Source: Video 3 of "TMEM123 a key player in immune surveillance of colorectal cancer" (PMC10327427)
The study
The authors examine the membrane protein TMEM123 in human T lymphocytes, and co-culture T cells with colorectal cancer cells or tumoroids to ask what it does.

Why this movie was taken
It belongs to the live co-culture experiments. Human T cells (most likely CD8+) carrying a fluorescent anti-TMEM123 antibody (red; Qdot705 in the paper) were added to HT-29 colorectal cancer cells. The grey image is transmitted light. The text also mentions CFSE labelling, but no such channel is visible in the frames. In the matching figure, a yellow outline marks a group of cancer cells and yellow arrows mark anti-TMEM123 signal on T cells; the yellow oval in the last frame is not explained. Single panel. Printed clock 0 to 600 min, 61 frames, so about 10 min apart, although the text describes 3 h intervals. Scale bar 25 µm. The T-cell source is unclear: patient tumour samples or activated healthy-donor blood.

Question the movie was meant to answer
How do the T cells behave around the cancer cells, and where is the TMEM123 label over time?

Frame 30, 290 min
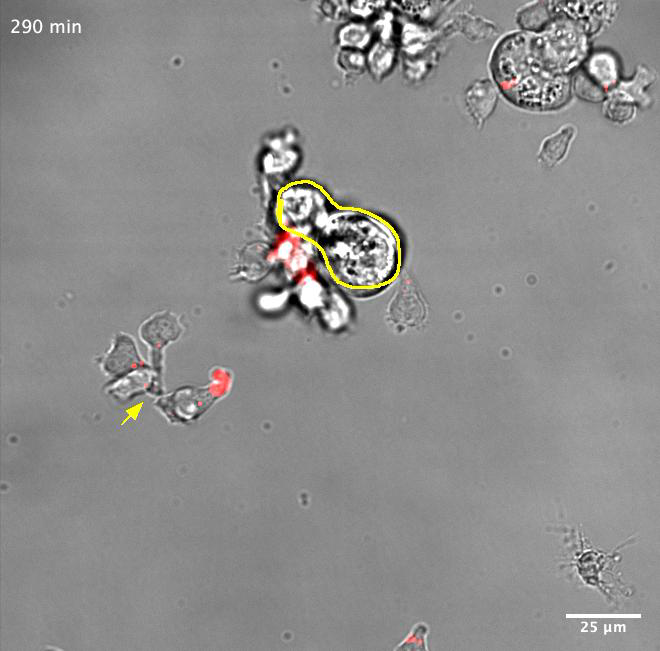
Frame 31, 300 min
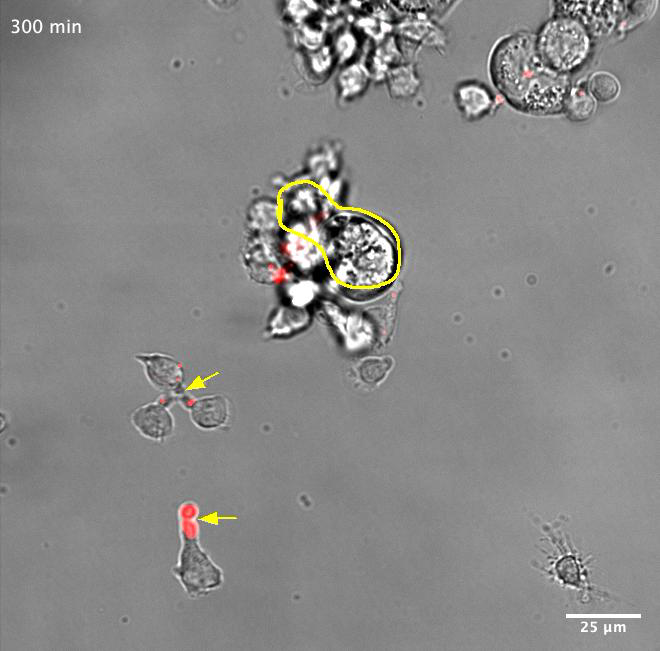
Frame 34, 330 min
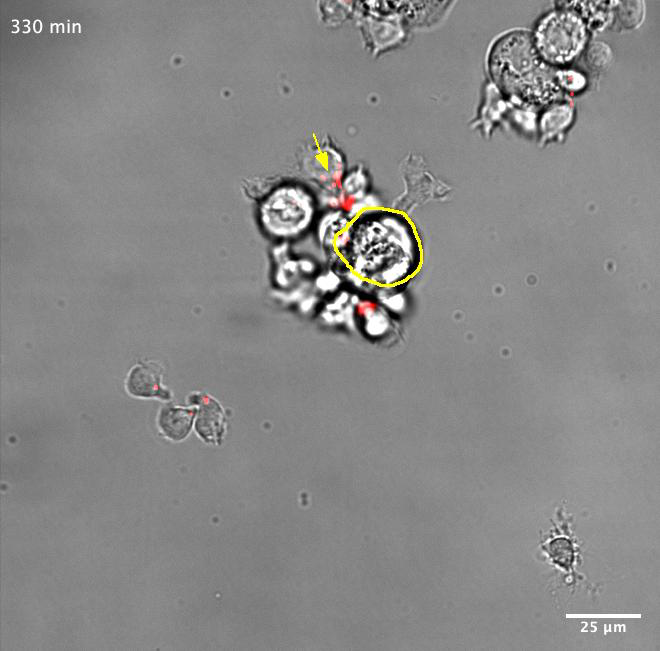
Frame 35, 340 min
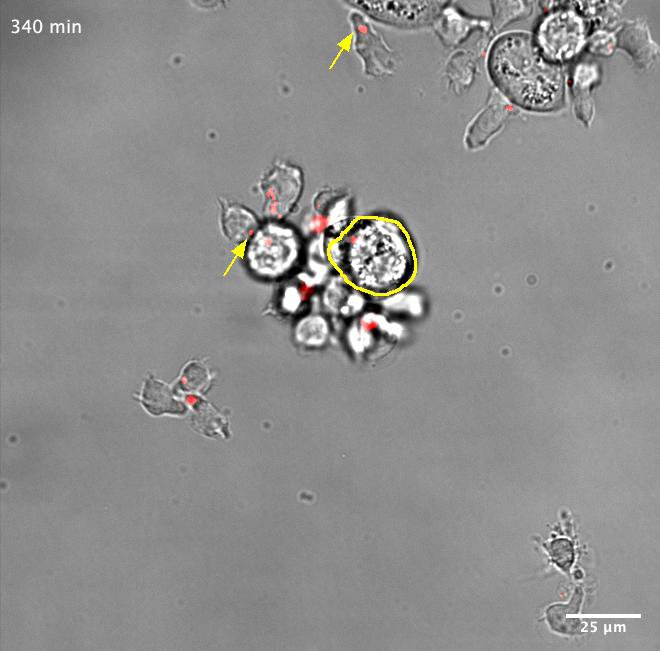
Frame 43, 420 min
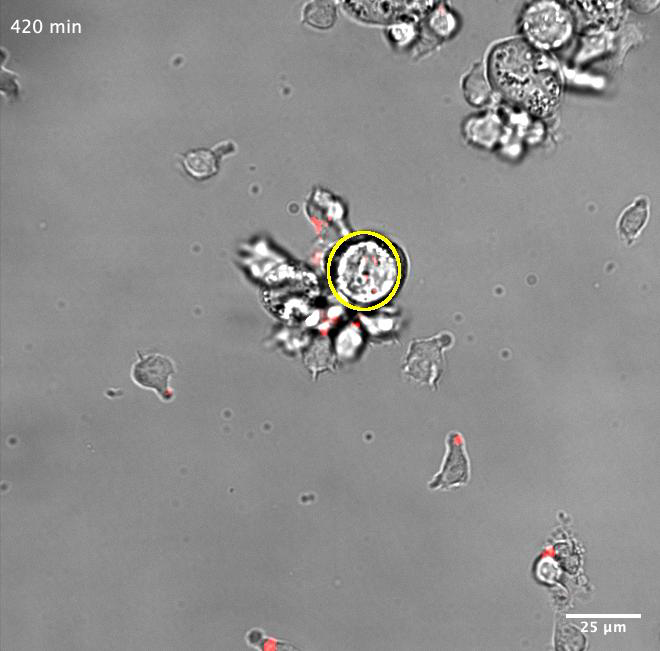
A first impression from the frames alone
An anchored non-tumour-like cell becomes a long-lived T-cell attachment site with TMEM123 at the tail contact. Seen: a small cell with fine, partly beaded processes is present by 290 min where none is seen at 270 min. It stays anchored for about 310 min. T cells visit and leave, then from about 420 min hold it with TMEM123 repeatedly at the contact; by 600 min it has become a granular lump beneath a smooth dome. Inference: it may be a contaminating myeloid cell, a spread T cell or a dying leukocyte. The growing dome suggests swelling, and tail capture here may reflect recognition of dying or adhesive cells.

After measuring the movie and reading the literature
T cells' tails hold one collapsing spiky cell
In one film of T cells meeting colon cancer cells, one small stray cell with beaded threads was accompanied for its last three hours by T cells touching it with labelled tails while it collapsed into a grainy lump beside a clear bubble; it looks like a dying cell, but its identity, its death and any role of the T cells were not tested.

No death dye, lineage stain, TMEM123 block or chance model exists for this event, so its cause is untested. What follows rests on one cell in one movie.

A spiky cell really does enter and become a resting place for T cells. At 280 min a body with the same branching threads is at the right edge; at 290 min it lies at lower right, about 49 um away if it is the same cell. The background does not shift between these frames. Floating, dragging or crawling could explain so fast a move. It is not strictly anchored: by eye it wanders about 10 um in the next 40 min.

From 290 to 410 min its beaded threads thin and shorten while T cells touch and leave. From 420 min red label is in the local window in 19 of 19 frames, against none in 10 of the 13 before. By eye it sits at the contact until 580 min; in the last two frames contact is uncertain. The red-tailed T cell changes side early, so more than one arrangement, and perhaps more than one T cell, is involved.

Meanwhile the held cell turns granular, and at about 480 min a smooth dome appears. Usable fits give 11.4-13.6 um with no trend, so growth is not supported. Its texture is below that of T-cell bodies in only 5 of 10 measured frames, mostly late; early it overlaps, and in 560-570 min no dome is clear. A membrane blister on a dying cell fits best, but an overlying T cell is not excluded.

The leading reading is a stray, failing leukocyte that collapsed while T cells held it by sticky tails. Beaded threads occur in apoptotic monocyte-like cells (PMC4490561), though retraction fibres or dendrites look alike. Killing remains possible: granularity and dome follow lasting contact by 20-60 min. The threads, however, were there before any contact on screen.

The TMEM123 part is ordinary. Label sits at T-cell tails in one T-cell-only cluster here and in Videos 1, 2 and 4. Its rising local share mainly reflects loss elsewhere. The paper describes uropod label and anchoring hotspots, and lasting uropod contacts between T cells are published (PMC2965768).

Fig. 6C contains the cell, unmarked, and the passages read do not mention it. What is new is one unreported collapsing cell accompanied by labelled T-cell tails for 180 min. It shows that such contacts are not confined to cancer cells; it does not show what they do.

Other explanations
1. Killed by the T cells (about 0.25; may overlap with the leading reading). For: granularity and dome follow the lasting contact of frame 43 by about 20-60 min; T cells had also touched a bead in frames 35-37; activated effectors. Against: beaded threads came before any contact on screen; contact is by the tail; 1 event, no marker. Order alone cannot exclude it.
2. Living dendritic cell or macrophage acting as a hub throughout (about 0.1). For: spiky shape, repeated visits, fast arrival. Against: granular collapse and clear dome.
3. Dome is an overlying flat T cell (about 0.15). For: T cells are always at the site; texture in frames 50-51 is in the T-cell range; dome not seen in 57-58. Against: circular rim without tail or ruffle, late texture near background.
4. HT-29 fragment (about 0.1). For: HT-29 cells present. Against: smaller, threads unlike HT-29 cells in view.
5. Antibody-triggered oncosis through TMEM123/porimin (about 0.05). For: porimin is cited as a pro-oncosis receptor and DC maturation marker; small red dots on the lump late. Against: almost no red on the cell before capture; strongly labelled T cells keep crawling.
6. Stage jump or splice: not supported.
These overlap and need not sum to one.

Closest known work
PMC2965768 (opened, keyword passages), nearest for the hold: T-cell uropods keep stable contacts with other T cells for over 20 min and most new contacts are at the uropod. Same: tail-mediated lasting contact. Differs: HIV-infected T cells, live T-cell partners, no TMEM123.
PMC4490561 (opened, keyword passages), nearest for the threads: apoptotic THP-1 monocytes form beads-on-a-string protrusions; Jurkat T cells normally do not. Same: beaded threads. Differs: induced, marked death; no T cells holding.
PMC10327427 (source, opened): same label at tails and anchoring sites, with cancer cells as partner.
PMC13078997 (abstract opening only): spiky DC synapses with CD8 T cells; identified living DCs.
PMC10421652 (title only, not opened): corrigendum to the source paper.
Left as new: one unreported spiky, collapsing cell touched by TMEM123-labelled tails for 180 min. Searches are limited to titles and abstracts.

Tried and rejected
Stage jump or splice: not supported (0.2 px shift). Dome growth in size: not supported. Rising local share of red as recruitment: rejected, field red falls. Selective attraction of TMEM123 to a dying cell: not supported, the label is at T-cell tails generally. Body tracking: dropped, merges with T cells. Drift after frame 31: estimates often failed because cells cross the window; not used. Two scripts failed. Dwell against chance: not testable with one cell; the one comparison cluster lasted about 60 min (frames 30-36). No calls remained for further tests at revision.

